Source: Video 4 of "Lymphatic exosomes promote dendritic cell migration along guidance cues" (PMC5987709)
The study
The authors collect exosome-rich vesicle fractions released by cultured human lymphatic endothelial cells, with or without TNFα, and test how they affect the migration of mature human monocyte-derived dendritic cells.

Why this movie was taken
It illustrates the 3D collagen migration assay used to track single cells. Videos 4 and 5 show it with or without a gradient of the chemokine CCL19; the printed label indicates that this is the version with CCL19. Whether vesicles or vesicle-free supernatant were also added is not stated. Primary dendritic cells are embedded in bovine collagen I. No fluorescent marker is described: the assay was filmed in brightfield with a 4x objective, so the bright cells on black are probably processed brightfield. Single panel. The white wedge at left marks the CCL19 gradient, its wide end (top) presumably the higher concentration. The assay was imaged every 60 s for 6 h; the movie has 51 frames, and their spacing is not stated. Scale bar length not given.

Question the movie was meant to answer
How do the dendritic cells move in collagen in a CCL19 gradient, and does their movement have any preferred direction?

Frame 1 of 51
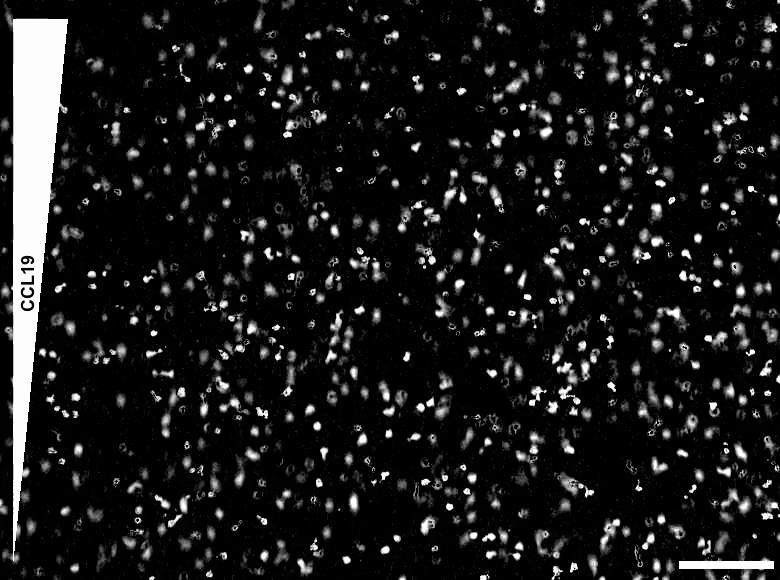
Mature human monocyte-derived dendritic cells sit scattered through a three-dimensional collagen I gel, a stand-in for the tissue they cross on the way to lymphatic vessels. From other work, mature dendritic cells carry CCR7, the receptor for CCL19. Uneven CCR7 signalling across the cell biases actin polymerisation toward the CCL19-rich side, while actomyosin contraction behind squeezes the nucleus through the pores. In such confining matrices, dendritic cells can move with little integrin adhesion, by pushing protrusions into gaps between fibres. CCL19 can also raise speed without giving direction, so the assay must separate faster wandering from true chemotaxis up the gradient.

At this starting point, the population spans the gradient with no obvious build-up at its presumed CCL19-rich end. The cells occupy many depths, since compact, sharp bodies lie among blurred ones; the hollow rings are probably a focus and processing effect rather than cell structure. Many cells look rounded, but some are elongated or lobed, and a few touch in small clusters, so some may already be polarised, although overlapping neighbours could look the same. Long axes share no clear direction. A single frame cannot show who is moving; displacement of individual cells will be the test.

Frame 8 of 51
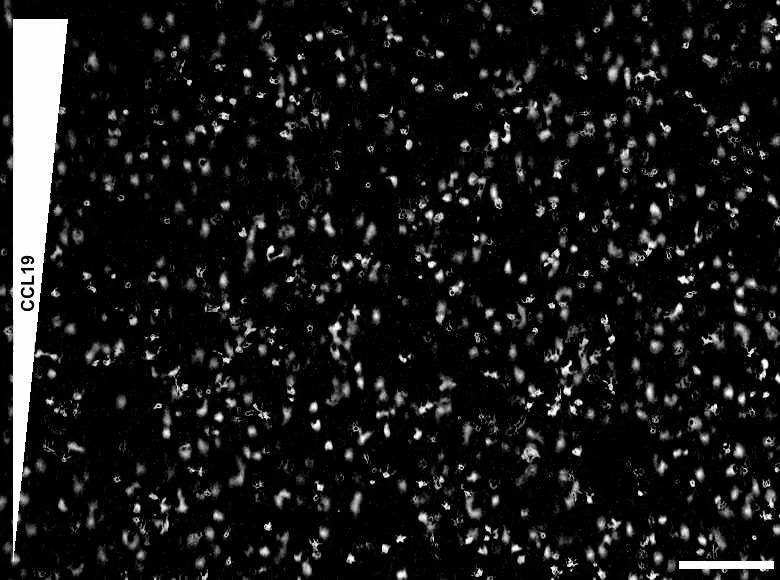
The dendritic cells begin the movie almost in place, reshaping modestly more than they relocate. Only about 5% of the cells that can be followed move by more than one body diameter over these frames, and those few go up, down or across the gradient without preference. Some rounded cells become angular, lobed or branched, and in the crowded group on the lower-CCL19 side compact neighbours turn into an irregular, partly strand-like arrangement, although across the whole population the average elongation hardly changes. A slight common sag away from the rich end in the first frames is probably the gel or stage settling, because still cells share it.

Probably, actin-driven protrusions are starting to probe pores as cells recover from embedding, while the CCL19 gradient is still spreading through the gel or cells have not yet polarised to it. These causes cannot be separated here. The cells are motile in shape, but neither sustained travel nor a directional bias is established yet.

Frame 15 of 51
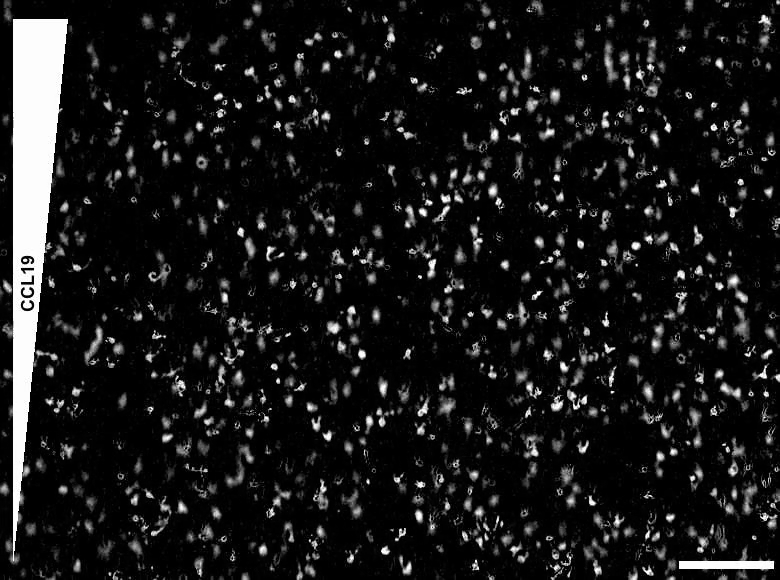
The dendritic cells now start to migrate, and their movement is biased up the gradient. About one followed cell in eight travels more than a body diameter in this interval; roughly half of these head mainly toward the presumed CCL19-rich end, most others go sideways, and almost none goes back down. One compact cell near mid-gradient moves steadily toward the rich end by about two body diameters. Elongated cells also lie along the gradient more often than at the start. Probably CCR7 signalling is now strong and uneven enough across each cell to favour protrusions on the rich side, with cells squeezing from pore to pore; whether the gradient or the cells had to mature first is not visible.

The response is uneven. About two-fifths of cells barely shift, and a few strongly curved ones hold nearly the same place and outline, probably trapped by small pores, poorly polarised or no longer viable. The strand-like group on the lower-CCL19 side breaks up into separate, compact bodies, so those contacts look transient. The rich end is not yet fuller, as expected when cells have moved only a few body diameters at most.

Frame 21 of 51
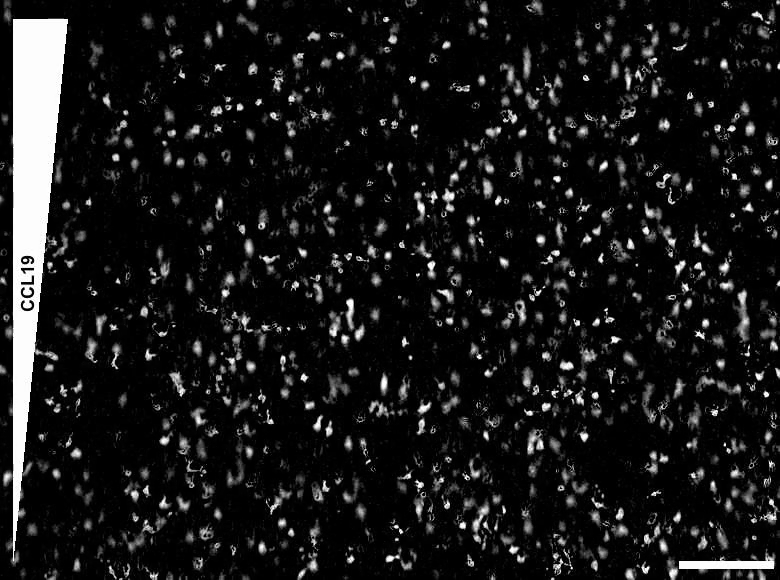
The dendritic cells are now clearly chemotaxing: movement up the gradient strengthens while cells keep remodelling and swapping neighbours. Of the cells that travel more than a body diameter, over half go mainly toward the presumed CCL19-rich end and only about one in twenty goes down. The compact cell followed near mid-gradient advances nearly three more body diameters without stretching into a long shape, so rapid travel does not require obvious elongation. Still cells beside such movers keep their positions, which shows that cells are crawling rather than the gel drifting.

About two-thirds of the elongated cells now lie within 30 degrees of the gradient axis, probably because protrusions on the rich side win and the rear trails behind. Slightly toward the lower-CCL19 side, a long body lies along the gradient, and on the side away from the wedge compact bodies join into a tall one, either one cell stretching or several lining up. Many other cells move sideways or hardly at all, so pore geometry and individual responsiveness probably limit how directly each follows the cue.

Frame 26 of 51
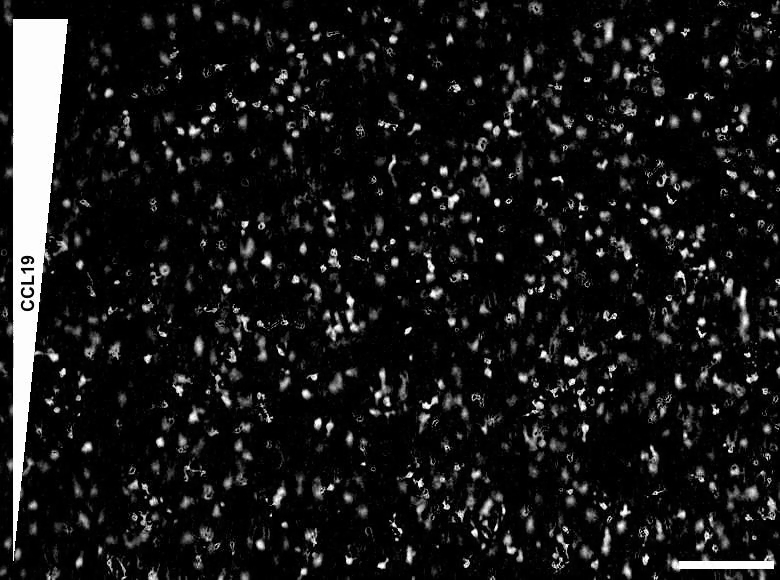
The dendritic cells keep climbing the gradient, at a steady pace compared with the previous interval. Among cells that move more than a body diameter, 41 go mainly up, 31 sideways and only two down, so the response is directional rather than just livelier wandering. The compact cell near mid-gradient gains about two further body diameters. Below the gel's middle, another cell shows how such a step can be made: its body shifts toward the rich end and leaves a short, thin tail on the low-CCL19 side. Probably the nucleus and cell body are squeezed forward through a pore while the last of the rear is slow to come free.

Not every cell joins in. Nearly half shift by less than half a body diameter, including branched cells that reshape in place, probably with protrusions in several pores and no dominant front. On the side away from the wedge, the tall body along the gradient persists. The long body just below the middle is shorter and its bulk lies slightly nearer the rich end, consistent with a rear pulled in, although it may be more than one cell.

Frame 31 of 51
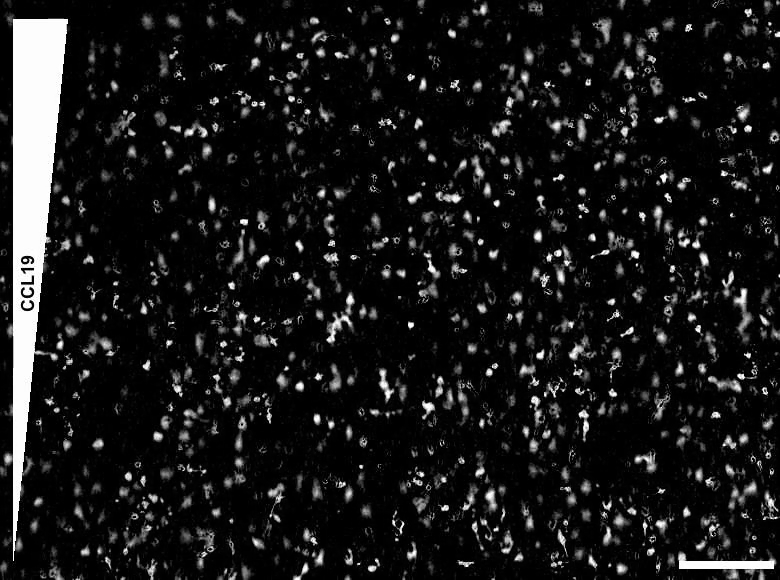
The dendritic cells continue to migrate up the gradient, and some draw out long shapes as they do so. Below the gel's middle, the tailed cell holds its thin end at the same place while the bulk of its body sits nearer the rich end and meets a neighbour ahead, so the strand along the gradient is best read as a held rear plus a new contact. A cell beside the wedge, near the low-CCL19 end, that had barely moved now advances about two body diameters toward the rich end, showing that cells can join the response late.

Other cells probe sideways. In the half nearer the rich end, one starts a thin process across the gradient while its body barely moves. Up-gradient movers still outnumber down-gradient ones, 43 to nine, with about 30 going sideways. Probably CCL19 biases which protrusion is followed by the nucleus, without suppressing all the others. The rich end is not visibly crowded, but that is a weak test, because cells can leave the field there while others arrive from below.

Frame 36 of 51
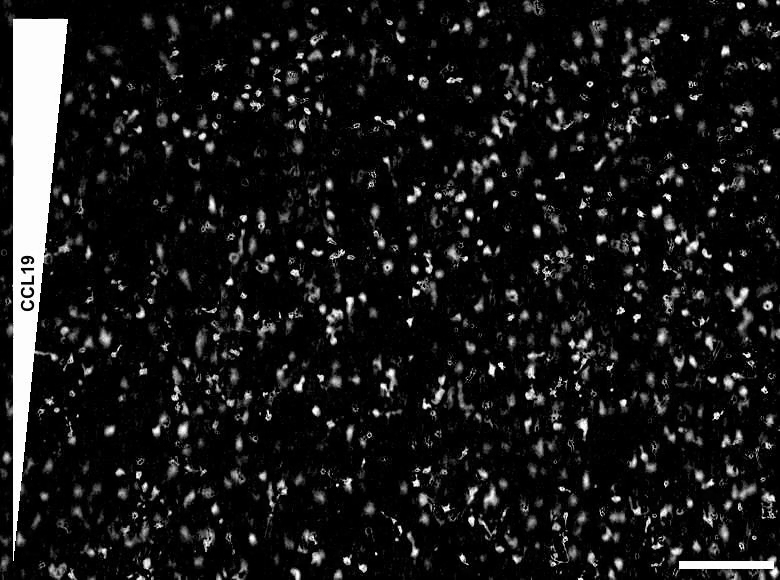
Dendritic cells make repeated extend-and-advance steps, and most of the net travel is toward the presumed CCL19-rich end. The cell beside the wedge covers another two body diameters up the gradient in five frames, one of the fastest runs visible, and opposite the wedge a compact cell in the half nearer the rich end starts a steady run in the same direction. Across the gel, 43 of the cells moving more than a body diameter go mainly up, 33 go sideways and four go down. Probably actin keeps opening the pore on the rich side and actomyosin then drives the nucleus and rear through it, so successive steps add up instead of cancelling.

Stationary cells show the opposite case. Nearer the rich end, the sideways process extends further across the gradient without taking the body with it. Below the middle, the tailed cell briefly contacts the body ahead but still holds its rear. On the side away from the wedge, the tall body separates into a V and a remnant, so it was probably several cells in contact.

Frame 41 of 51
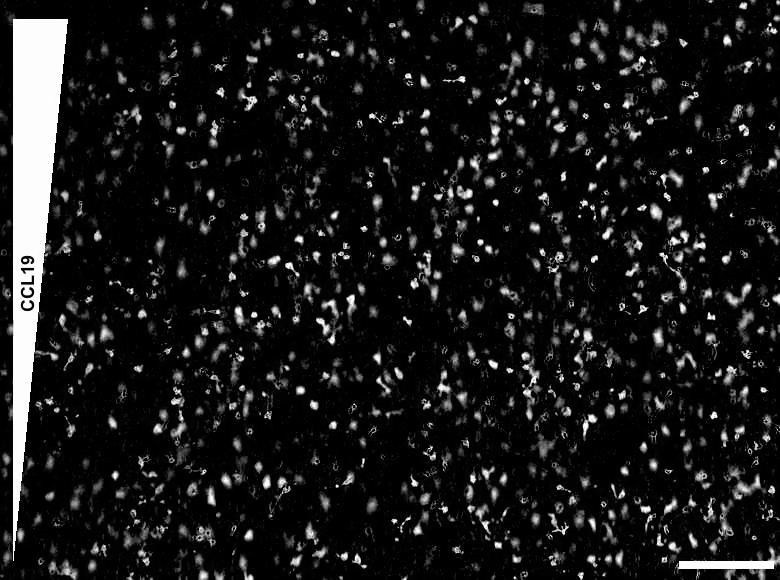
The dendritic cells are still moving up the gradient, now with the strongest contrast so far: 57 cells travel mainly toward the rich end by more than a body diameter and only two go down. On the side away from the wedge, near mid-gradient, a small branched body becomes joined to a rounded one by a slender strand along the gradient. Both ends shift toward the rich end over these frames, so this is probably a leading part that pulls ahead of a held rear, or two cells in contact following the same cue, rather than a probe reaching toward low CCL19.

Opposite the wedge, the compact cell in the half nearer the rich end continues its run with little elongation. Below the middle, the tailed cell reshapes from angular to slender while its thin end remains at the same site, as if the rear is still held or the bulky nucleus blocked. A cell nearer the rich end keeps its sideways process with almost no displacement. Chemotaxis is therefore a population response made up of persistent movers, sideways explorers and cells that stay put.

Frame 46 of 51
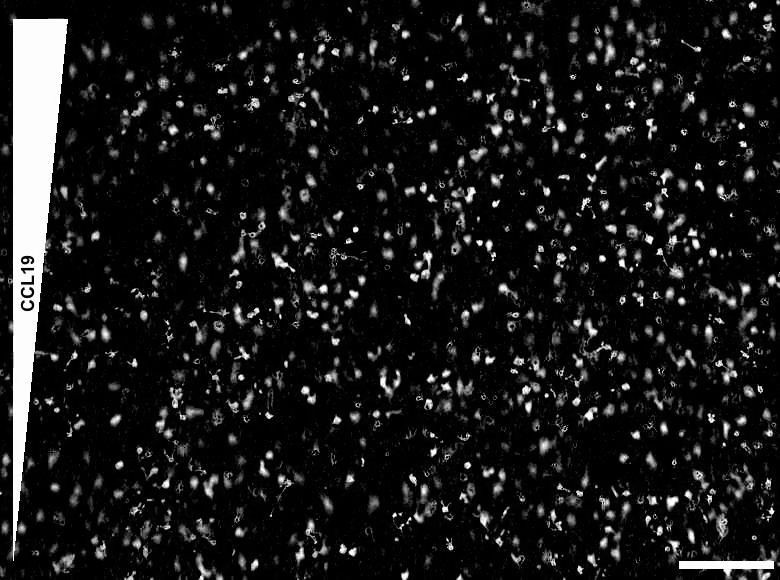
The dendritic cells keep advancing up the gradient, and several finish steps begun earlier. Below the gel's middle, the cell that had held a thin tail for many frames finally frees it: between two successive frames its rear jumps about one and a half body diameters toward the rich end. This fits a held rear released under contractile tension, though tension itself is not seen. Opposite the wedge, the lower body of the strand pair moves up toward its partner and the strand shortens but stays, as expected when a rear catches up with its front.

Movement is not all directed. The compact cell near mid-gradient that had climbed steadily now travels about two body diameters across the gradient, and nearer the rich end a cell withdraws its sideways process, as expected for a probe that fails to become the leading front. Near mid-gradient, separate bodies form a wavy chain across the gradient beside an arch that becomes more zigzag. Even so, 50 cells make clear moves mainly up, 39 sideways and only one down, so the bias toward CCL19 is maintained.

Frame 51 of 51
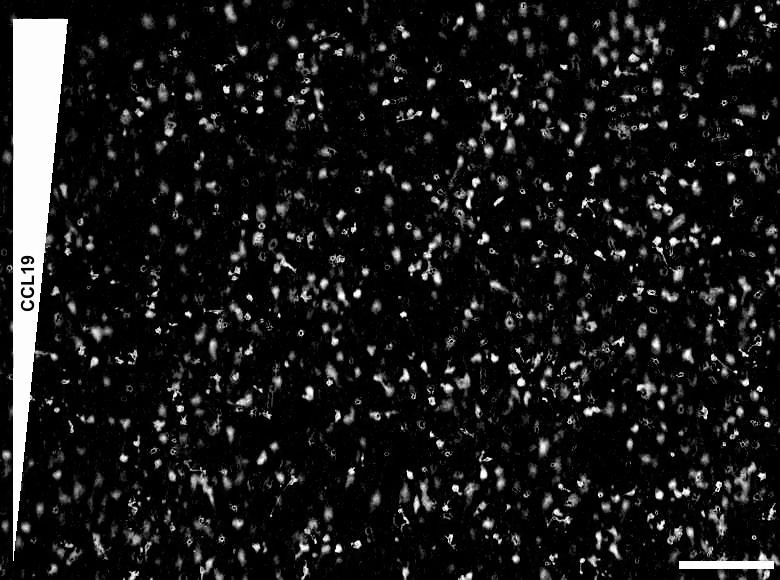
The dendritic cells finish the movie still migrating up the gradient. Cells making clear moves mainly toward the rich end outnumber those going down 62 to 10, with 39 moving sideways. Opposite the wedge, the compact cell in the half nearer the rich end ends nearly eight body diameters closer to the CCL19-rich end than when its run began about 20 frames ago. Over the whole movie from frame 8, about three-fifths of the cells that can be followed throughout gain at least one body diameter up the gradient, about 6% lose that much, and about a fifth hardly move.

Local remodelling continues alongside. The wavy chain loosens within about two frames, and the neighbouring zigzag arch gathers into a compact, angular body that stays put, as expected if contraction withdraws competing protrusions. The slender strand opposite the wedge persists, and toward the side edge a thin oblique process appears, either a probe or a trailing rear. The rich end remains only marginally fuller, probably because cells leave the field there and others enter from below; the direction of travel, not crowding, shows the chemotaxis.

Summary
Mature dendritic cells migrate up the CCL19 gradient through collagen. From other work, they advance by flowing and squeezing: actin pushes the front into pores and myosin II contraction drives the nucleus and rear through [PMC11970720]. CCR7 senses CCL19, and a gradient stabilises leading-edge protrusions [PMC9395945]. Times are frame numbers because spacing is unstated; if the movie spans the full 6 h, frames are about 7 min apart.

In frames 1–8 cells reshape a little but hardly travel, and in no preferred direction. From about frame 8 a drift toward the presumed rich end appears, grows until about frame 22 and then stays steady to frame 51, averaging about one body diameter per 20 frames. Elongated cells also align: about 45% lie within 30 degrees of the gradient axis at frame 1 and about 65% at frames 21–26, then 50–60%. The response is mixed. Some cells run for several body diameters, others move sideways, and about a fifth barely move. One cell holds a thin rear from about frame 26 to 44 and then frees it.

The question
Yes: the cells have a clear preferred direction, up the CCL19 gradient. Of the cells followed for at least 40 frames that moved more than two body diameters, about 60% went mainly up and about 4% mainly down. Cells that stay still show this is not drift of the gel. In the companion movie without the gradient label (Video 5), the same measurement gives about 20% each way. This fits published CCL19 chemotaxis of human dendritic cells in collagen [PMC5145889].

The gradient appears to steer more than it speeds: late in the movie, displacement per frame is similar to that in Video 5. Different density, cell preparation or added vesicles could affect that comparison. The rich end fills only marginally, because the field is a window that cells can enter and leave, so crowding is a poor test. The movie does not show CCL19, CCR7 or actin, and cannot say what vesicles contribute.

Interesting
1. Directed movement starts late and builds over about 15 frames. The gradient may still be forming, or cells may be recovering from embedding. I am confident of the delay, not its cause; in Video 5 cells already crawl from the start. A labelled tracer or CCL19 of matching diffusion, and a pre-formed gradient, would separate these.

2. Many cells stay put or reshape in place while neighbours climb, and some hold a thin rear for many frames. I am confident of the mixture. Low CCR7, tight pores, a stuck nucleus or poor viability could explain it. CCR7, viability and nuclear labels, looser collagen and myosin inhibition could tell these apart.

3. Cells near the rich end drift up less than those farther away (about half as fast), though they move just as much. The gradient may be flatter or CCR7 saturated there, but my confidence is low, because a weaker position trend also appears in Video 5. Measuring the gradient across the gel and changing the CCL19 dose would test this.

